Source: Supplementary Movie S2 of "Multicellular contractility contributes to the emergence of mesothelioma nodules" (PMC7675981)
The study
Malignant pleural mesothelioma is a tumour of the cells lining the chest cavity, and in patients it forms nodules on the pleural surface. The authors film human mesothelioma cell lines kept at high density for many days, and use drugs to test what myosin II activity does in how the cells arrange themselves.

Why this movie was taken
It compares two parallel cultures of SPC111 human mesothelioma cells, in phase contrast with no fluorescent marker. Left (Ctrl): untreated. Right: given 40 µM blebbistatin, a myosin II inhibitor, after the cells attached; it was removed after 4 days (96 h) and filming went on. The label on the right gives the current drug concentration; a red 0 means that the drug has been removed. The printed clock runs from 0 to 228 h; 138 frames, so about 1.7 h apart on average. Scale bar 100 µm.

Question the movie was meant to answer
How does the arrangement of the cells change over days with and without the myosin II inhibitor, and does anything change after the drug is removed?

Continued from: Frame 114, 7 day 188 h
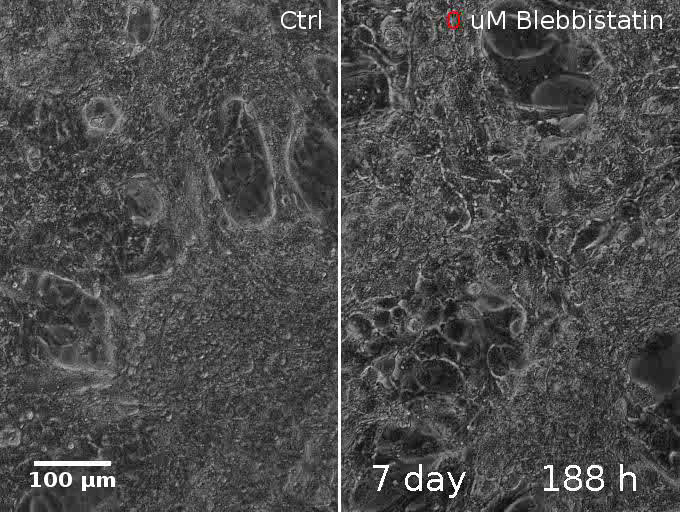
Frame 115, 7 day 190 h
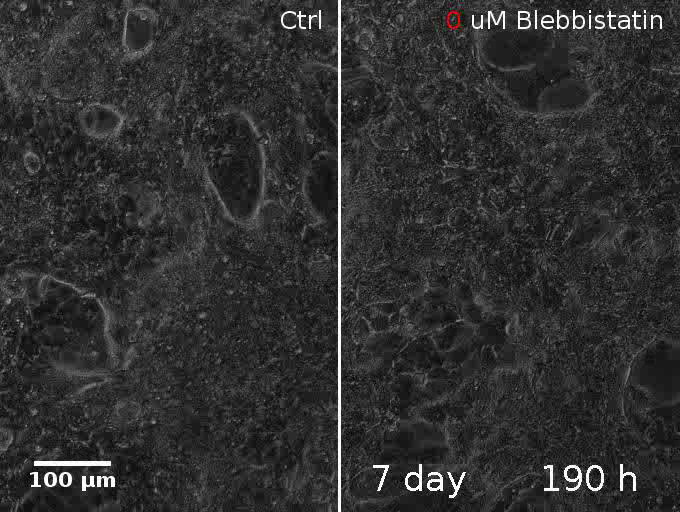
The control cells thicken the wall between the paired tall basins. The inner basin shortens from about 165 to 145 µm and becomes a smooth egg shape, while the facing rim of its neighbour draws back, so the dividing wall widens from roughly 15 to 50 µm. Here the wall gains ground at the basins' expense, as if their rims were closing. Tension along each rim, probably from myosin II, would smooth and shrink the basins, with crawling cells filling in behind. The small area beside them loses its edge, while the first basin stays angular and open.

The washed-out cells give their basins smoother boundaries: the ragged lower side of the upper clearing becomes one arc, and a curved edge borders the side basin. This suggests tension shared along linked cells. The short bright strands in the dense layer largely vanish as the image dims, so I would no longer use them as evidence of tension. No mounds are distinct.

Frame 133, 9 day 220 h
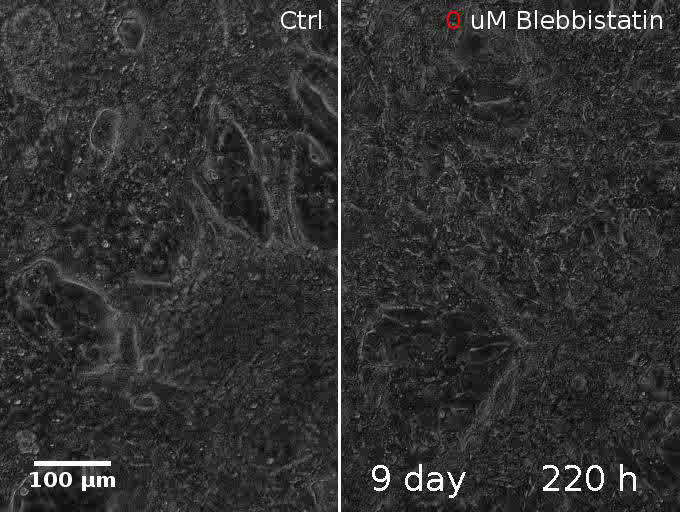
The control cells now draw into a dense, fine-grained territory with cords anchored along its edge. A raised, curved border to it appears by 195 h; by 215–220 h the paired basins taper or end against it, with parallel, stretched bundles running up between and beside them. A narrow wall also separates it from the first basin. Taut bundles meeting a compact mass fit myosin II pulling toward a focus, perhaps an early nodule, though phase contrast cannot show its height and proliferation may add density. The wall I described as gaining ground has thinned again by about 205 h, so the basins were not steadily closing.

The washed-out cells largely fill the upper clearing, mainly after 205 h. In the lower one, the pocket mesh reorganises by 210 h into strands converging on one sharp apex, still there at 220 h. Restored tension focused on dense, cohesive cells would explain this, but aligned migration could contribute. A distinct mound is still not evident.

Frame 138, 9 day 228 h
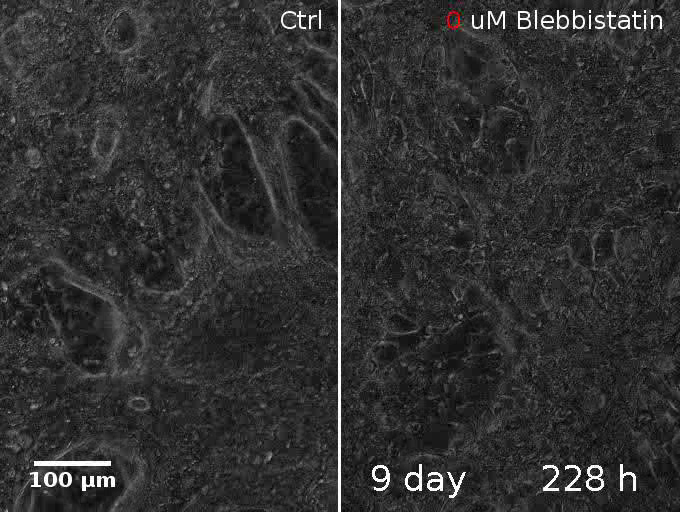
The washed-out cells lose their single pulling focus and spread tension around the basin instead. The sharp apex holds through 221 h, blunts by 223 h, and by 225 h is replaced by a rounded rim beside a broad, grainy ridge. This sudden change after hours of stability suggests that an adhesion or junction yielded, though inward crawling could also blunt a corner. By 226–228 h cells reopen thin pockets in the upper clearing, so its filling was temporary, and others at the side.

The control cells keep their mature architecture: cords still run from the paired basins into the dense territory. The narrow slit beside the first basin pinches into a small pocket within a thicker wall, a curved rim forms above the dense territory by 226 h, and a basin becomes clear at the lower edge.

Cells made ridges here without drug and after washout, but not in it, supporting a myosin II role. With no culture kept in drug beyond 96 h, time and density remain alternatives, and nodules are unproven.

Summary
Mesothelioma cells hold one another through cadherin junctions and the substrate through integrins, and myosin II pulling through both probably sets how they arrange. In the control, surplus cells clump on a near-confluent layer within hours. By about 40–71 h the layer itself gathers into thick ridges around thin basins still floored by stretched cells. These keep remodelling: one basin lengthens from about 140 to 200 µm at 86–91 h and shrinks by 126 h. A grainy wedge rounds into a compact, nodule-like mass by about 103 h, and by 215–228 h cords run from paired basins into a larger dense territory.

Under blebbistatin, cells still crawl, spread and crowd. Clearings open from about 10 h, shift, reopen, and largely close by 50–58 h. By 95 h grainy, crowded patches mix with broad, flat cells, without raised ridges or clean edges. After washout at 96 h, nothing decisive changes for many hours; a thickened rim forms by 121–126 h and large basins by 136–156 h. These partly fill and reopen, with a grainy ridge by 225 h. Proliferation probably adds density throughout.

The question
The movie answers this partly. Untreated cells change from a layer with surplus cells on top (0 h) to ridges and basins (71 h) and then dense territory with cords (228 h). Cells in blebbistatin stay a shifting mosaic that becomes crowded but not walled (21, 71 and 95 h). After removal they develop smooth-rimmed basins resembling the control's (126 and 156 h), though ridges remain weaker at 228 h. This supports reversible dependence on myosin II. It does not prove it: the control started with more surplus cells, only one field per condition is shown, and no culture stayed in drug beyond 96 h. Phase contrast gives no height, so nodules are not demonstrated.

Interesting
Gaps open in drug (10–11 h, again by 20–28 h) and heal, and cells crowd there too. Opening and packing may need only crawling, weak adhesion or division, with myosin II stabilising and shaping rims. I am fairly sure of the gaps, less of the mechanism. Test: image membrane-labelled cells, with traction microscopy and graded inhibition.

Recovery is slow. A thickened rim takes about 25–30 h after washout, although fibroblasts rebuild actin bundles within minutes (PMC3396643). Cells may need to rebuild tension across many junctions, density may limit them, or drug may linger, because blebbistatin above 10 µM can precipitate, stick to surfaces and redissolve slowly (PMC4886532). Confidence is moderate. Test: repeat with a soluble derivative, following phosphorylated myosin light chain and traction after washout, at matched densities and with continued drug.

Slow states end abruptly: a basin enlarges at 86–91 h, and a washed-out apex gives way at 223–225 h. Adhesions or junctions may yield under load, but crawling could do the same. Confidence is low. Test: laser-cut rims to measure recoil while imaging paxillin and E- or N-cadherin at short intervals.

